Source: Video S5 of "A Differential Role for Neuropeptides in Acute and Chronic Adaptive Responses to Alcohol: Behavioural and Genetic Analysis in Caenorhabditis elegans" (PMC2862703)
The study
The authors test how worms move and navigate towards food in a "food race" on agar, either in the presence of ethanol or after long exposure to ethanol followed by its removal, and compare wild-type worms with mutants.

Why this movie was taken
It shows one egl-3(ok979) mutant that has never been exposed to ethanol, filmed without ethanol, as the baseline for ethanol-treated worms of the same strain. egl-3 encodes a homologue of a proprotein convertase, and the mutant is deficient in processing most neuropeptides. The single adult was washed, placed on a food race plate 2 cm from the edge opposite the bacterial food, and filmed after 5 min. Single panel, grey-scale, dissecting microscope; no fluorescent marker, the worm is dark on pale agar. The methods give 30 s recordings of up to 150 frames (this file has 150, so about 0.2 s per frame), played at 2x speed. No clock or scale bar is visible in the frames supplied; head and tail are not labelled.

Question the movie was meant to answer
How does an ethanol-naive egl-3 mutant move, bend and change direction on the plate?

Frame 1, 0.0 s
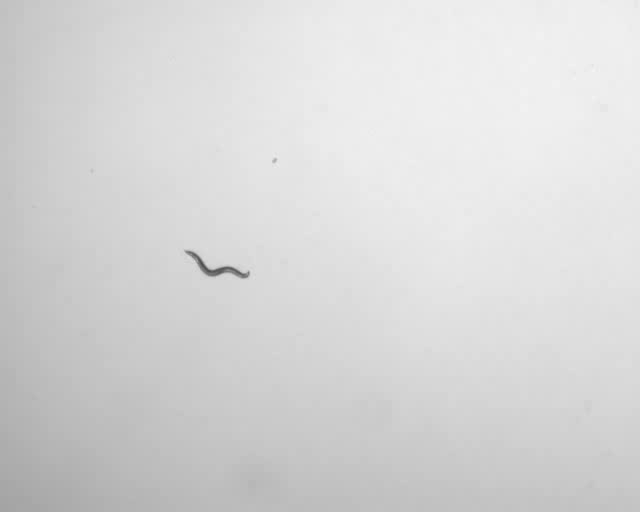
This adult worm crawls by passing dorsoventral bends along its body. In *C. elegans*, cholinergic motor neurons contract body-wall muscle on one side while GABAergic neurons relax the opposite side. Stretch feedback helps pass each bend to the next segment, and internal pressure and the cuticle turn muscle shortening into bending against the agar. Command interneurons select forward or backward crawling, while head neurons steer and set up turns.

Neuropeptides tune this circuit. EGL-3 cleaves their precursors inside dense-core vesicles, so this mutant should lack most mature peptides while classical transmission stays largely available. In other work, egl-3 mutants are often sluggish and reverse less readily when touched. The movie asks what crawling, bending and turning remain without ethanol, so that ethanol effects in this strain can be judged against that baseline.

The mutant now holds a shallow S-shaped wave, with alternating bends along the trunk and a tight hook at one tip. The motor system can therefore still produce opposed dorsal and ventral contractions, and the body is neither limp nor coiled. The hook may be a head swing or a curled tail; neither tip can be identified with confidence. One posture cannot show whether the wave is travelling, or which way.

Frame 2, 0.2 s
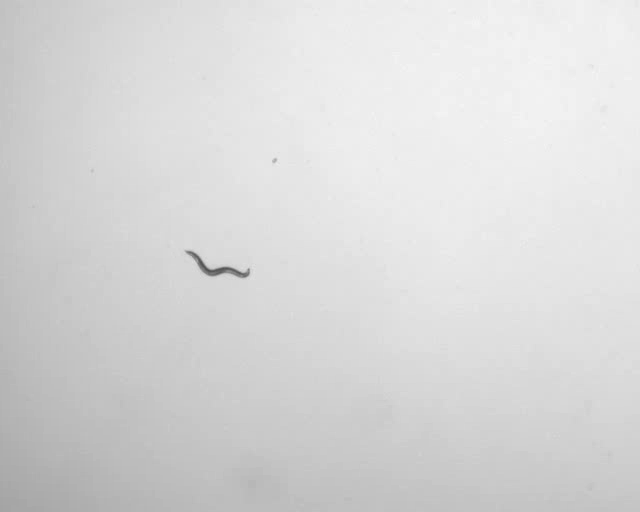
The mutant is deepening a bend at one end while the rest of its body barely changes. Within about 0.2 s the hooked tip turns further toward the same side and the hook becomes longer and rounder, whereas the trunk keeps nearly the same S-shaped wave and the opposite tip scarcely shifts. Muscle on the inside of the hook has probably gone on shortening, while the opposite side is stretched or relaxed, so local control of bending works at this speed without most mature neuropeptides.

A quick, independent tip movement would suit a head swing, driven by head motor neurons that can bend the anterior separately from the trunk, but a tail tip curling up is still possible. The crest in the mid-body seems slightly flatter and nearer the unhooked end, which would fit a wave leaving the hooked end. That shift is too small to establish crawling direction, and the worm has made no clear net progress.

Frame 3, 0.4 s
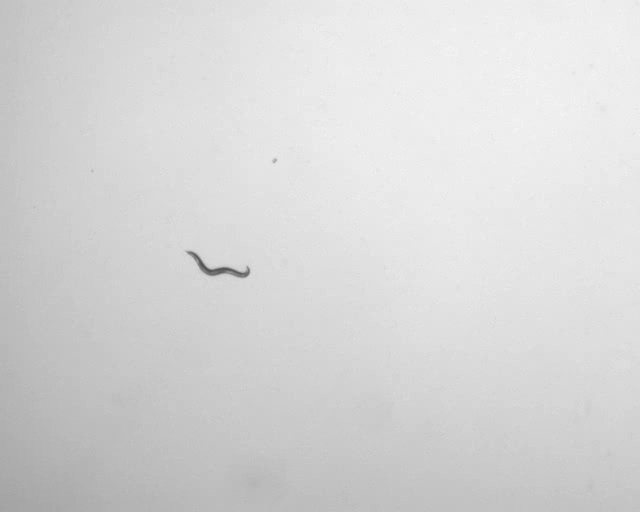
The mutant keeps turning its active end toward the same side, so this is one continuing bend rather than a to-and-fro flick. The tip has now swung past a right angle to the neighbouring trunk, about 0.4 s into the movement, while most of the trunk holds its shape. Muscle on the inside of the hook has probably kept shortening. A strong bend confined to the tip fits a head swing better than passive tail movement, though anatomy still does not identify the head.

The mid-body crest lies slightly farther from the hooked end, consistent with a bend travelling away from it. If that end is the head, the mutant is sending bends tailward as in forward crawling. The other tip has barely moved, so the worm has made little progress and its direction remains provisional. Rapid tip bending evidently does not require normal EGL-3-dependent peptide processing, but its rate cannot be compared with wild type here.

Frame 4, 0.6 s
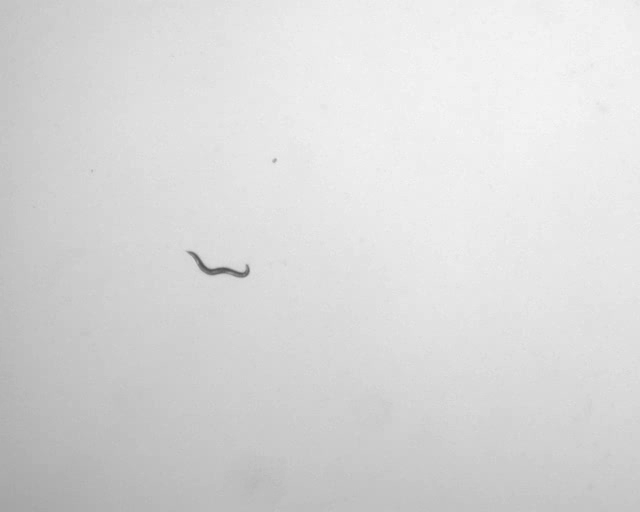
The mutant is holding the bend at its active end rather than reversing it, so the swing has slowed or paused. The hook keeps its direction, but the arm beyond the bend is slightly longer and less tightly curled. Just behind it, the trough and the mid-body crest lie marginally farther from that end, while the opposite, finely tapered tip has drawn in slightly toward the trunk.

Together, these small shifts suggest that the muscle contraction is starting to spread from the tip into the neighbouring segment, as when a head bend feeds a forward-travelling worm's body wave. The tapering also makes the trailing tip a plausible tail. Each shift is close to the limit of what can be resolved, so forward crawling remains probable rather than established. The worm has made almost no net progress in 0.6 s, too short a stretch to call it sluggish.

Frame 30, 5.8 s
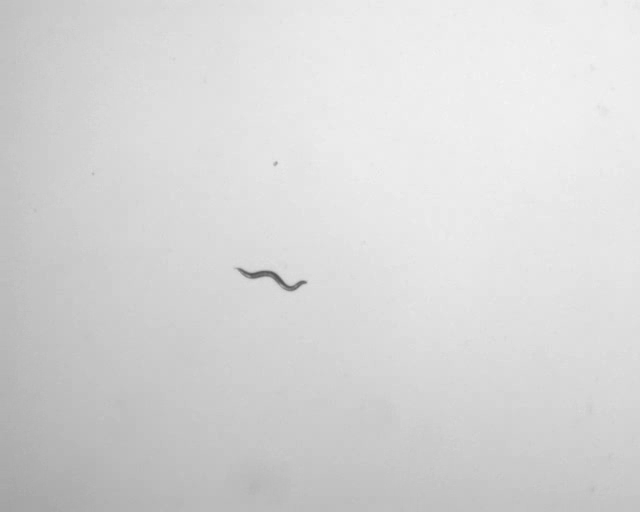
The mutant is crawling forward: over 5.2 s it has advanced by roughly two-thirds of a body length, with the swinging end leading and the finely tapered tip following. This supports the earlier identification of head and tail, although internal anatomy still does not confirm it.

The head swings from side to side about every 1.2 s, and each head bend starts a half-wave that passes down to the tail. The bends stay nearly fixed on the agar while the body moves through them, so the worm slips little. The likely cause is a sequence of motor-neuron and muscle activity starting at the head, with stretch feedback helping to recruit each segment. Advance is steady when averaged over a second; small jumps between neighbouring images reflect uneven frame timing, not hesitation. At about 4.1 s the worm blurs and the agar and worm shift together by a few hundredths of a body length, as if the plate or microscope was nudged, and the worm keeps crawling without a pause.

The worm keeps roughly its original heading. Coordinated propulsion therefore survives the peptide-processing defect. The average, about 0.13 body lengths per second, would fit the sluggish movement reported for egl-3 mutants (PMC3642046), but there is no wild type here for comparison.

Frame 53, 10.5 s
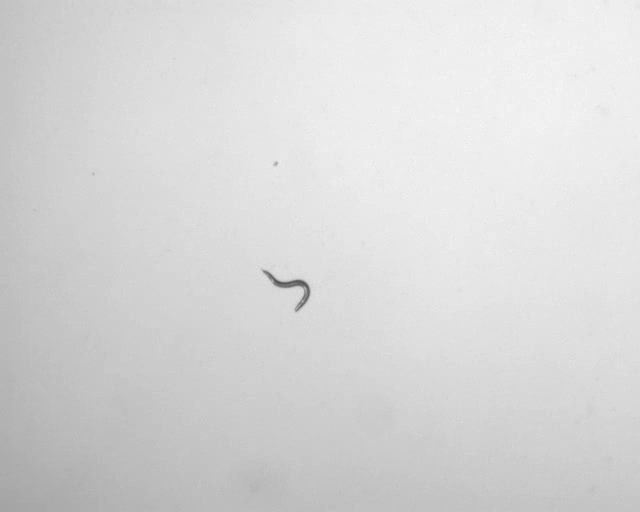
The mutant has hesitated, steered forward into a sharp turn, and is now backing out of it. It crawled on until about 7.7 s, then made almost no progress for a second while its head reached outward and then curled strongly to the opposite side. It next pushed about a fifth of a body length into that curl, so a deep bend formed in the anterior trunk and brought the head round roughly a right angle to the former heading. One-sided contraction of anterior muscle, driven by head and neck motor neurons, probably made this turn; dorsal and ventral sides cannot be told apart. The head was already swinging to the other side, as for the next half-wave, when forward travel ended at about 9.9 s.

Over the last 0.6 s the head straightened and drew back toward the deep bend, as the tail slid outward by about a tenth of a body length. The bend itself stayed in place, so the body is reversing along its own track. In other work, AVA-type command interneurons and A-type motor neurons drive such reversals, replacing the forward circuit. This switch therefore survives without normal EGL-3 processing, though its trigger is unknown. The paler, blunter anterior supports the head assignment.

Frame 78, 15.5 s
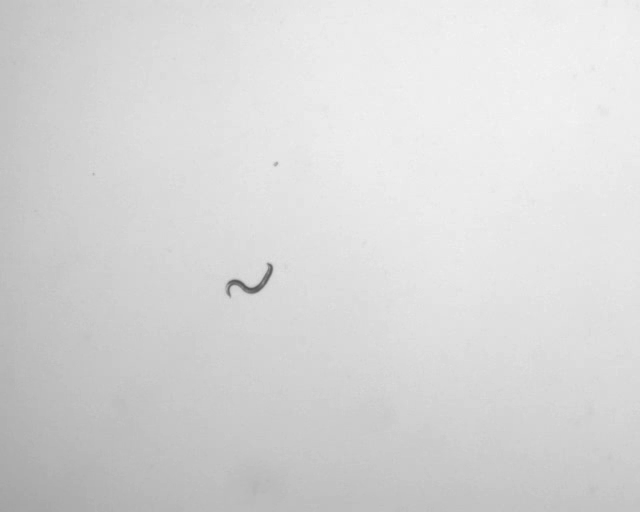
The mutant has completed a sustained reversal and has now stopped, and its head is swinging toward a new direction. It backed without interruption until about 15.3 s, covering about nine-tenths of a body length along its own track since 10.5 s, at roughly 0.18 body lengths per second. The tapered tail led, and bends arose at the tail and passed headward, the reverse of the order in forward crawling. These bends were distinctly deeper than in the first forward run, which suggests stronger one-sided contraction when the A-type backward system drives the body.

Over the last 0.6 s the tail edges outward only slightly and the trunk bends stay put, while the blunter head straightens and then curls to the opposite side. The head now bends the same way as the adjacent trunk, probably as head and neck motor neurons switch which side contracts. In other work, longer reversals are almost always followed by a deep omega turn (PMC5965667), but this could still be an exploratory swing. Sustained backing and independent head control evidently do not need normal EGL-3 processing; whether the new heading is kept remains to be seen.

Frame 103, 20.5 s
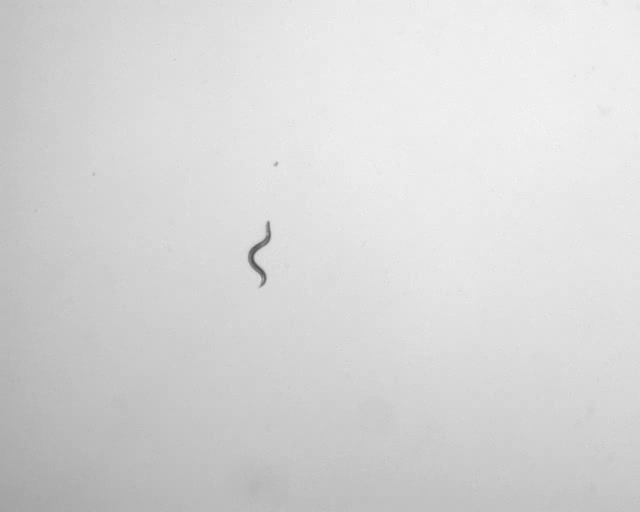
The mutant has turned and gone back to forward crawling, so its motor circuit has switched out of reverse. Forward travel began again by about 16 s, slowly at first (about 0.12 body lengths per second until 18.3 s). Meanwhile the head swung out, then curled strongly a second time toward the side of its first curl. At about 17-18 s the body formed an open C with the nose pointing back toward the tail, yet the nose stayed at least a quarter of a body length from the rear trunk. In other work the head slides along the body during a closed omega turn (PMC8932558); this turn did not close. Head and neck muscle on one side probably made the curl, and the head then swung to the opposite side and led the body out of it.

The head-to-tail axis has swung by about 40°, toward the side of the curl. The paler head now lies about half a body length beyond its place at 15.5 s, and the tail sits near where the middle of the trunk had been. Over the last 0.6 s the head advances about a tenth of a body length while the trunk bends stay almost in place on the agar and the tail draws in behind. In other work, AVB-type interneurons and B-type motor neurons drive forward crawling. Without normal EGL-3 processing, this worm can still switch direction both ways and restore a regular body wave.

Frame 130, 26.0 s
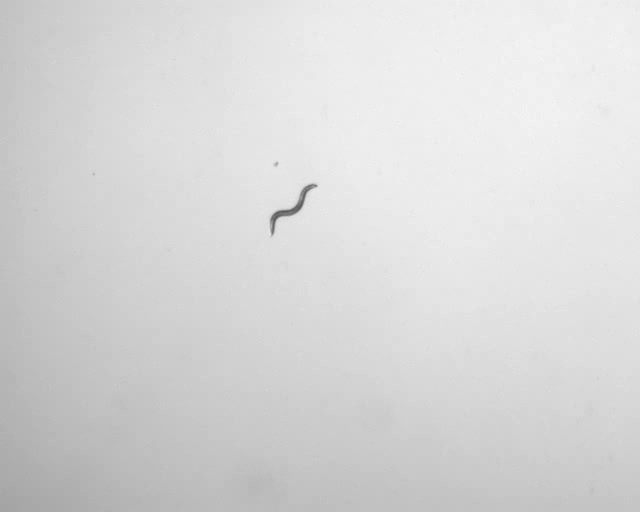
The mutant has kept crawling forward while curving gradually, so its forward circuit stays engaged as it steers. The head has advanced about three-quarters of a body length, and the tail now lies where the anterior trunk was at 20.5 s, as expected if the tail follows the head's track. The head-to-tail axis has swung by about another 35°, this time back away from the side of the curl that made the turn, and without the deep body bend seen around 10.5 s. Slightly stronger head and neck contraction on one side probably biased the path; in other work, SMB and SMD motor neurons contribute to such steering, and loss of the SMDD pair makes worms circle (PMC6010301). The frames do not show whether food odour guides it.

Over the last 0.6 s the head curls to one side, starting the next half-wave, while the trunk bends stay nearly fixed on the agar and the tail straightens and slides in. The average, about 0.14 body lengths per second, matches the first forward run, so the reversal has not lastingly slowed this mutant. The worm never backs up in this interval.

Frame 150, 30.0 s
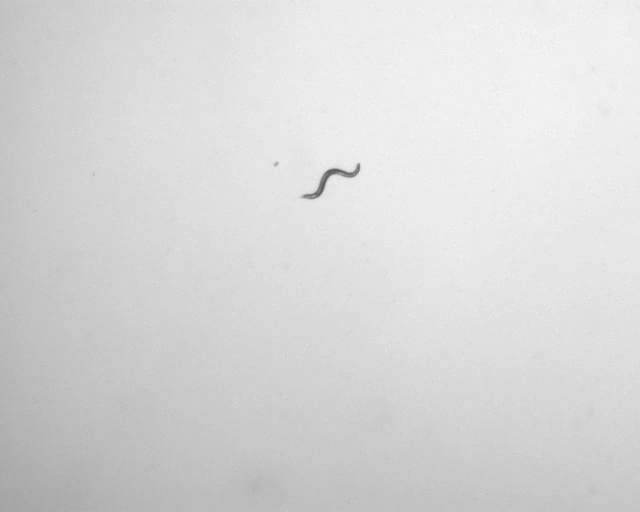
The mutant is still crawling forward, and its steering circuit leaves the path only gently curved. Over 4 s the head advances by roughly 0.6 body lengths and the tail reaches about where the anterior trunk was. The body axis swings about 20° toward the side of the head curl at 26.0 s, although part of that change may reflect undulation phase.

Over the last 0.6 s the head curls to the opposite side while the trunk bends stay almost fixed on the agar and the tail straightens and draws in. Alternating head contractions are therefore still starting new half-waves. At about 0.15 body lengths per second, speed roughly matches the earlier runs, with no visible sign of fatigue.

As an ethanol-naive baseline, this worm combined steady crawling, sharp and gradual turns, and sustained backing without normal EGL-3 processing, presumably through largely intact classical synapses. One worm cannot show whether its speed or reversal rate is abnormal.

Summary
This adult crawls when head bends start half-waves that pass along its trunk muscles and grip the agar. Forward and backward circuits set the direction of the wave, while head and neck muscles steer.

The mutant deepened one head bend with little progress at 0–0.6 s, then crawled forward at about 0.13 body lengths per second, swinging its head about every 1.2 s. Progress nearly stopped at 7.7–8.7 s while the head cast to both sides. The worm then pushed into a deep anterior bend that brought the head round by roughly a right angle, and at about 9.9 s it began to back out along its own track.

Backing lasted until about 15.3 s and covered about one body length at 0.18 body lengths per second, with deeper bends than in forward crawling. The head then swung and curled, forming an open C at about 17–18 s, as forward travel resumed slowly from about 16 s. From 20.5 to 30 s the worm continued at about 0.14–0.15 body lengths per second, curving gently. Classical synapses probably support these actions.

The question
The movie answers this clearly for one worm, and only partly for the strain. Without ethanol, this egl-3 mutant crawls in regular S-shaped waves with little slip (0.6–7.7, 20.5–30.0 s). It pauses briefly (about 8 s), makes one deep anterior bend (8.7–9.9 s), reverses once for about 5.4 s (9.9–15.3 s) and reorients through an open turn (about 16–18 s). It then steers gradually, finishing roughly 50° from its starting heading.

A single 30 s recording without a wild-type worm cannot establish normal speed, bend depth or reversal frequency, and the food direction is not shown. In the paper's companion movies, the ethanol-treated egl-3 worm barely changes place over the same number of frames, so active crawling in this one is a useful baseline. The ethanol-naive wild type has only 60 frames, so its speed cannot be compared safely.

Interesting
1. The turn after the reversal stayed open: the nose came no nearer than about a quarter of a body length to the rear trunk. The wild-type worm of the companion movie follows its reversal with a closed omega turn, its head touching and sliding along its body. In other work, flp-18 mutants often make open omega turns (PMC8932558) and longer reversals (PMC5965667). Loss of mature FLP-18 is therefore a plausible cause here, but with one worm per strain this is a guess. Score nose-to-body contact and reversal length in many worms, with egl-3 rescue and flp-18 mutants.

2. A pause with head casting and a deep anterior bend came just before the reversal. The worm may have abandoned a turn, or a sensory cue may have stopped it. The order is clear; the cause is unknown. Image calcium in AVA and the head motor neurons during such pauses.

3. Gradual curving after 20.5 s brought the heading partly back toward the original one. This could be sensory steering or a chance bias. Rotate or remove the food, and test odour-sensing mutants.

4. At 4.0–4.2 s the agar specks and worm shift together and one frame is blurred, so the plate or microscope was nudged. The worm kept going forward and reversed only about 6 s later. This could reflect the weak touch response reported for egl-3 mutants, or a stimulus too slight to matter; confidence is low. Apply calibrated taps to mutant, wild-type and rescued worms.

